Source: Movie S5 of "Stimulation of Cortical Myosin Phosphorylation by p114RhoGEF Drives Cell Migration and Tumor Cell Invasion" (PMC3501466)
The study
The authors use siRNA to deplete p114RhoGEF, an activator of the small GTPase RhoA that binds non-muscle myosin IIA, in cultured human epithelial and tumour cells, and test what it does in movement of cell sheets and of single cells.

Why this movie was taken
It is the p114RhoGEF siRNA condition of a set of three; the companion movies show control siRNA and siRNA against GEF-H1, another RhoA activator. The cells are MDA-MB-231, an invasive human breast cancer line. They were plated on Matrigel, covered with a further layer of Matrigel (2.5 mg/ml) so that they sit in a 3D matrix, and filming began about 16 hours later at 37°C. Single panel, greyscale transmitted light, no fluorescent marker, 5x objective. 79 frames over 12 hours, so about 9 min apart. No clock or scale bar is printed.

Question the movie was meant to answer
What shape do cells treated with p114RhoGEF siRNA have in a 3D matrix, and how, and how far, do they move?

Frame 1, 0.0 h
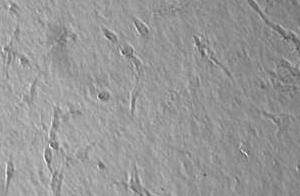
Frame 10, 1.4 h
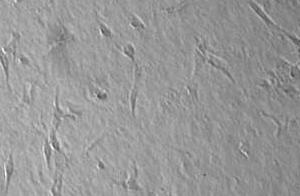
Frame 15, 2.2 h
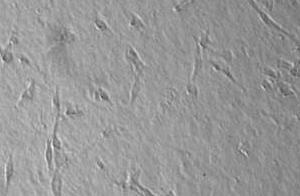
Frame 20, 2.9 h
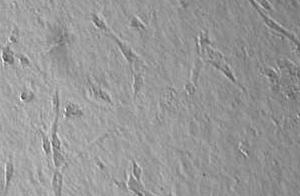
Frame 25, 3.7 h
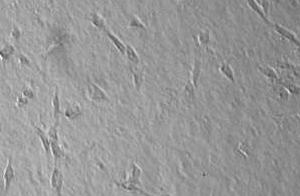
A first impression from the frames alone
A path left empty for about 6 h is occupied again with the same elbow and diagonal. Seen: a faint spread cell lies beside the chain at 0-0.6 h. It narrows to a fine straight diagonal line that is clear at about 1.2-3.4 h and then fades. From 9.2-9.5 h a knob-tipped process leaves the chain across the same ground. By 11.2-12.0 h a hook-shaped cell has its elbow where the early cell stood, and a fine line runs from it at about the same angle as before. It also appears to reach the small dark body that has stayed in place since the start. Note 13 called this matrix free of visible cells, but it had been occupied earlier. Inference: an earlier cell may leave a lasting groove, an aligned laminin cable or a deposited fibre that later protrusions follow hours afterwards. A single cell that left focus and returned would look similar.

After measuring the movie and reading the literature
Cell arm regrows along its old path
In one clear case (1 arm, 1 movie) a cancer cell arm in gel grew out along a thin line, pulled back, and after about six hours with nothing visible there a new arm grew along the same line to within about a pixel; most vacated paths were not re-used, and cells given control siRNA did the same as often.

In one event in this movie, a thin cell arm in Matrigel goes out along a diagonal, comes back, and about six hours later an arm goes out along nearly the same diagonal. The first reader saw the coincidence but misread the first half: the early cell does not simply fade. Material at an elbow beside the chain moves up the diagonal, is furthest at frames 15-18, and is drawn back to the chain by about frame 31. The ground then looks empty. At frames 59-60 a knob-tipped process leaves the chain, reaches the old elbow, and from about frame 65 a fine line grows up the diagonal.

After correcting drift with fixed debris, the early line lies at 40 degrees and the late at 44, within about a pixel sideways. A weaker registration gave more angle scatter near the elbow, 34-50 and 46-52 degrees. Visible retraction and regrowth argue against a cell that left focus.

The cause is untested, and the one test possible came out negative. In the empty interval there is no dark line at that place, although the same measure finds both episodes. This rules out a cue with the arm's contrast, not a narrow channel or trail at 5x. The movie cannot say whether the arm made the route: the cells had 16 hours in the gel and the elbow is occupied in frame 1. Nor is it shown that both arms belong to one cell.

Re-use is the exception. Of elongated paths empty for at least 20 frames, 8 of 55 were re-covered at the same orientation here, 6 of 29 with control siRNA and 4 of 14 with GEF-H1 siRNA; small sideways shifts give 1-3% on average and at most 10%. It is above chance, yet some hits are cells rocking in place. There is no sign that it depends on p114RhoGEF, with one movie per condition. The control has one clean example, matching in one of three late windows.

The paper does not mention it in the passages read; Figure 5 shows stills and accumulated distance, and Figure S2 is another assay. The nearest paper shows this cell line opening lasting channels in a plastic gel with repeated protrusions; epithelial cells retrace their own footprints on patterned surfaces. What remains is one label-free case in plain Matrigel with a long visible absence: a new case of a known kind. Imaging labelled laminin from plating onward would show whether the first arm writes the route.

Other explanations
(a) Pre-existing seam or gel-layer boundary, not made by the cell: 0.3 (within the 0.6). For: elbow occupied in frame 1 after 16 h in gel; low overall re-use. Against: no static line in the gap (weak limit). Not separable here.
(b) Hair-thin remnant stayed below detection and the later arm refilled it: 0.15. For: below resolution. Against: signals near zero.
(c) Coincidence, or geometry of a cell anchored at one chain position: 0.15. For: chosen after viewing; 8 of 55 vacated paths re-covered, including cells rocking on their axis. Against: local shifts of 4-7 px give 3% on average, maximum 9%.
(d) One cell left focus and returned: 0.07. Against: tip-first retraction to the chain and visible exit from it.
(e) Drift or static grain: 0.02. Against: drift corrected; exceeds blank areas.
(f) Effect of p114RhoGEF loss: not supported; 8 of 55 v 6 of 29 in control, one movie each.

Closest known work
Nearest: PMC6175826 (opened). MDA-MB-231 in basement membrane-alginate gels make cyclic protrusions; densification persists after retraction, and channels last at least 3 h after lysis and are migrated through. Same: cell line, basement-membrane ligand, extension and retraction before re-use. Differs: channels imaged directly, engineered gel, EGF. Left as new here: one case in plain Matrigel of a second arm on the same kinked line after about 6 h of visible absence, with no channel shown.
PMC8257581 (opened): MDCK cells retrace their own fibronectin- and laminin-containing footprints on 1D and 2D patterns. Differs: 2D, epithelial.
PMC10431708 (opened): MDA-MB-231 follow membranous tracks left by fibroblasts. Differs: fibroblast-made, mostly 2D.
Abstract only: PMC9091308, PMC7552779, PMC10605924.

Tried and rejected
Static groove or fibre in the gap: not found. Condition difference: not supported. General path memory: most vacated paths not re-used, 47 of 55, 23 of 29 and 10 of 14. Pixel overlap with shifted maps: 2.9x, 3.5x, 1.8x at zero shift, but in S6 the overlap at zero shift is below the highest shifted value and orientation agreement is lower than at far shifts (46% v 58%), so not relied on. Looser event count of 12, 11 and 2 replaced by the counts with denominators. (111,60) in S4 and both S6 hits rejected: a cell stays close by, is about 7 px off, or rounds up. The S5 vertical case drifts to 67-71 deg and about 4 px off. A check's angle scatter came with a weaker registration (end drift 1.9 v about 2.5 px) and a background that includes occupied frames.

